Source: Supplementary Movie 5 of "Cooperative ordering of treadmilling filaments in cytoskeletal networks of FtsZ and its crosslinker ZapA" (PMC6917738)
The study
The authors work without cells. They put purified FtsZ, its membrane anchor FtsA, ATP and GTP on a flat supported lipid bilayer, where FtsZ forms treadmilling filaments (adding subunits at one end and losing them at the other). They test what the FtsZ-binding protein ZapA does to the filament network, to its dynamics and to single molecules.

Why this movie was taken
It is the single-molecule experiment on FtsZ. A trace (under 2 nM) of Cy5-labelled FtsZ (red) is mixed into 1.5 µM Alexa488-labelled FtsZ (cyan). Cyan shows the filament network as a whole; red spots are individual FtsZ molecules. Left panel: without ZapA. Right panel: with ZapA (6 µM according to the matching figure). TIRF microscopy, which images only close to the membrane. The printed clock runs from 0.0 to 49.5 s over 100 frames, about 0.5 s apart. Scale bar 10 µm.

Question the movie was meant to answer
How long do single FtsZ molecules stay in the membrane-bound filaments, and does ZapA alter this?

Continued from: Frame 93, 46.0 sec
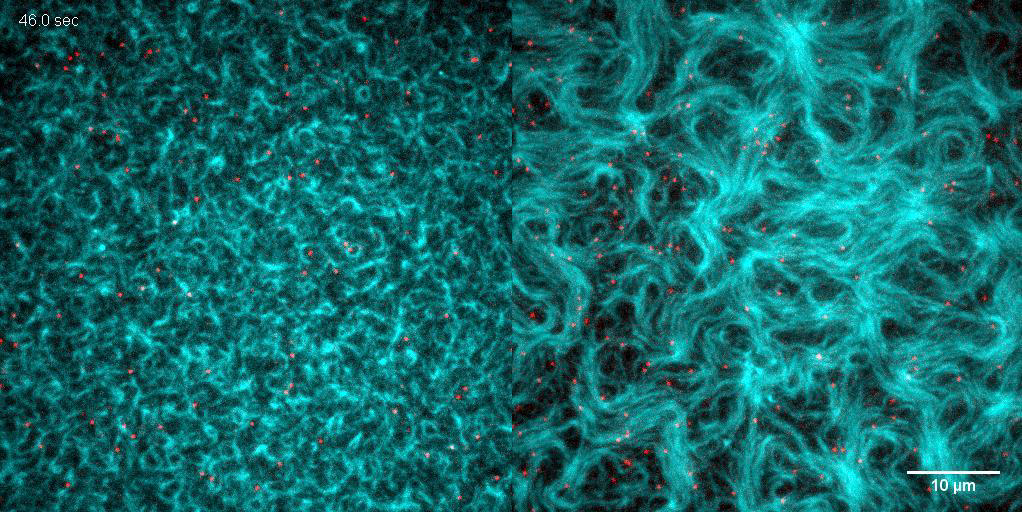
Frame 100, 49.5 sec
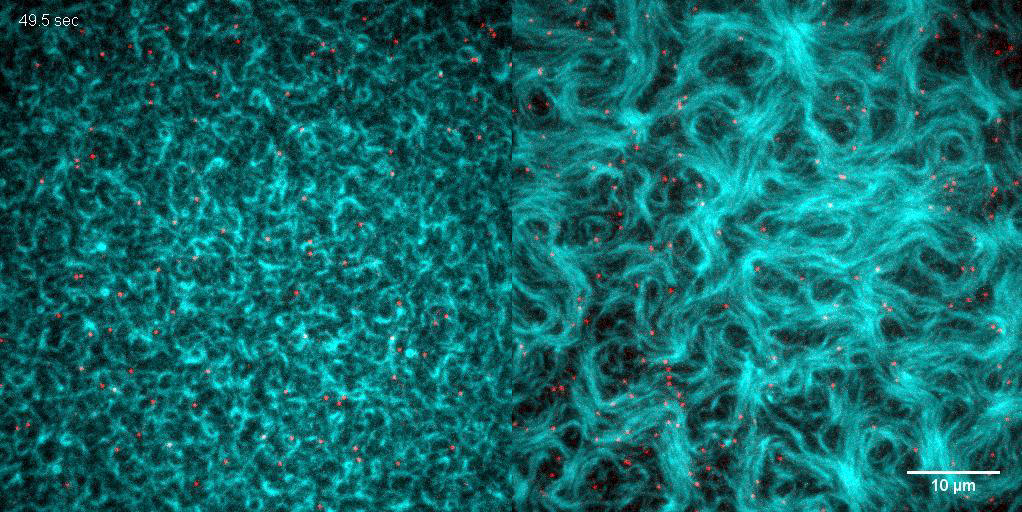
FtsZ turnover is still running at an apparent steady state as the recording ends. Without ZapA, at least eight Cy5-FtsZ molecules in the same region hold position from 46.0 to 49.5 s while the curved filaments around them reshape. Both labelled subunits on one small ring are lost by 46.5 s, yet its outline is recognisable to 47.5 s. Of a pair about 1 µm apart, one is lost by 46.5 s and the other stays to the end. A newcomer nearly 2 µm from that survivor arrives by 46.5 s and is gone by 49.0 s, so subunit loss again follows neither neighbourhood nor order of arrival. About as many labelled molecules are bound as at the start, so arrivals from solution replace those lost to dissociation or bleaching.

With ZapA, the streams and gaps keep the layout they had at the start, while single molecules still come and go. Across the movie, molecules that stay at least 2 s last a further 3.6 s on average without ZapA and 3.7 s with it, before correction for bleaching. ZapA therefore stabilises filament organisation without detectably holding subunits longer, probably because its crosslinks allow the aligned filaments to keep treadmilling.

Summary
GTP-bound FtsZ polymerises on FtsA at the membrane and should treadmill, gaining subunits at one end and losing them at the other while each subunit stays in place. Without ZapA, short curved filaments and small rings largely rebuild within 4 to 8 s throughout the 49.5 s, but many Cy5-FtsZ molecules hold still for several seconds as filaments around them change. That fits treadmilling past stationary subunits. Some structures outlast their labelled molecules: an oval ring at 17.5-19.0 s and a compact spot at 22.5-26.0 s. They are not permanent: a ring that closes near 6 s comes apart by 21.5 s. With ZapA, probably through crosslinking, FtsZ forms broad streams of aligned filaments around FtsZ-poor gaps. Their main layout is recognisable from 0.0 to 49.5 s, though fine strands rearrange, while single molecules arrive and vanish among them. ZapA therefore stabilises network organisation without visibly stopping subunit exchange. Arrivals must be new binding; any single loss may be dissociation or bleaching.

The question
Largely answered: single molecules stay a few seconds, and ZapA does not detectably change this. Tracked through every frame, 31% of bound molecules without ZapA and 33% with it remain 4 s later. Molecules that stay at least 2 s last a further 3.6 s and 3.7 s on average, with the difference between about -0.3 and +0.4 s. Without ZapA the network loses its pattern over about the time a subunit stays; with ZapA the pattern far outlasts its subunits. More molecules are bound with ZapA (about 176 against 112 at a time), mainly because more arrive, though the two recordings may differ in labelled FtsZ or detection. Very brief visits are commoner without ZapA, but faint spots make these uncertain. Bleaching shortens the apparent stays and could hide a small difference. The study's FRAP movie (Supplementary Movie 4) argues against a large one: bulk FtsZ regains half its recoverable signal in about 7 s in both networks. Correction still needs several exposure intervals, as done for FtsZ elsewhere (PMC9098913).

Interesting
1. Small rings without ZapA can outlast labelled subunits (17.5-19.0 s; two molecules lost by 46.5 s with the ring recognisable to 47.5 s), and one ring lasts about 15 s. Rings may be treadmilling closed filaments that survive until they open. Confidence is moderate for persistence, low for mechanism. Compare ring and subunit lifetimes, with wild-type and GTPase-deficient FtsZ.

2. With ZapA, several Cy5-FtsZ molecules share one FtsZ-poor gap at 42.0 s and largely disperse by 46.0 s. Molecules that land in FtsZ-poor areas stay about as long as those in dense streams, so gaps may hold sparse filaments turning over like the bundles, or FtsZ bound directly to FtsA. Confidence is moderate that binding is reversible, low on what they bind. Compare with polymerisation-deficient FtsZ.

3. Neighbouring subunits leave independently. Without ZapA, molecules 1 to 2.5 µm apart vanish in the same half second in 4% of pairs, no more than the 6% for molecules 10 to 15 µm apart; with ZapA both are 6 to 7%. So loss of long stretches of filament at once is not the main exit route. Confidence is moderate at this scale, low below 1 µm, where pairs are few. Test with denser labelling along single filaments.

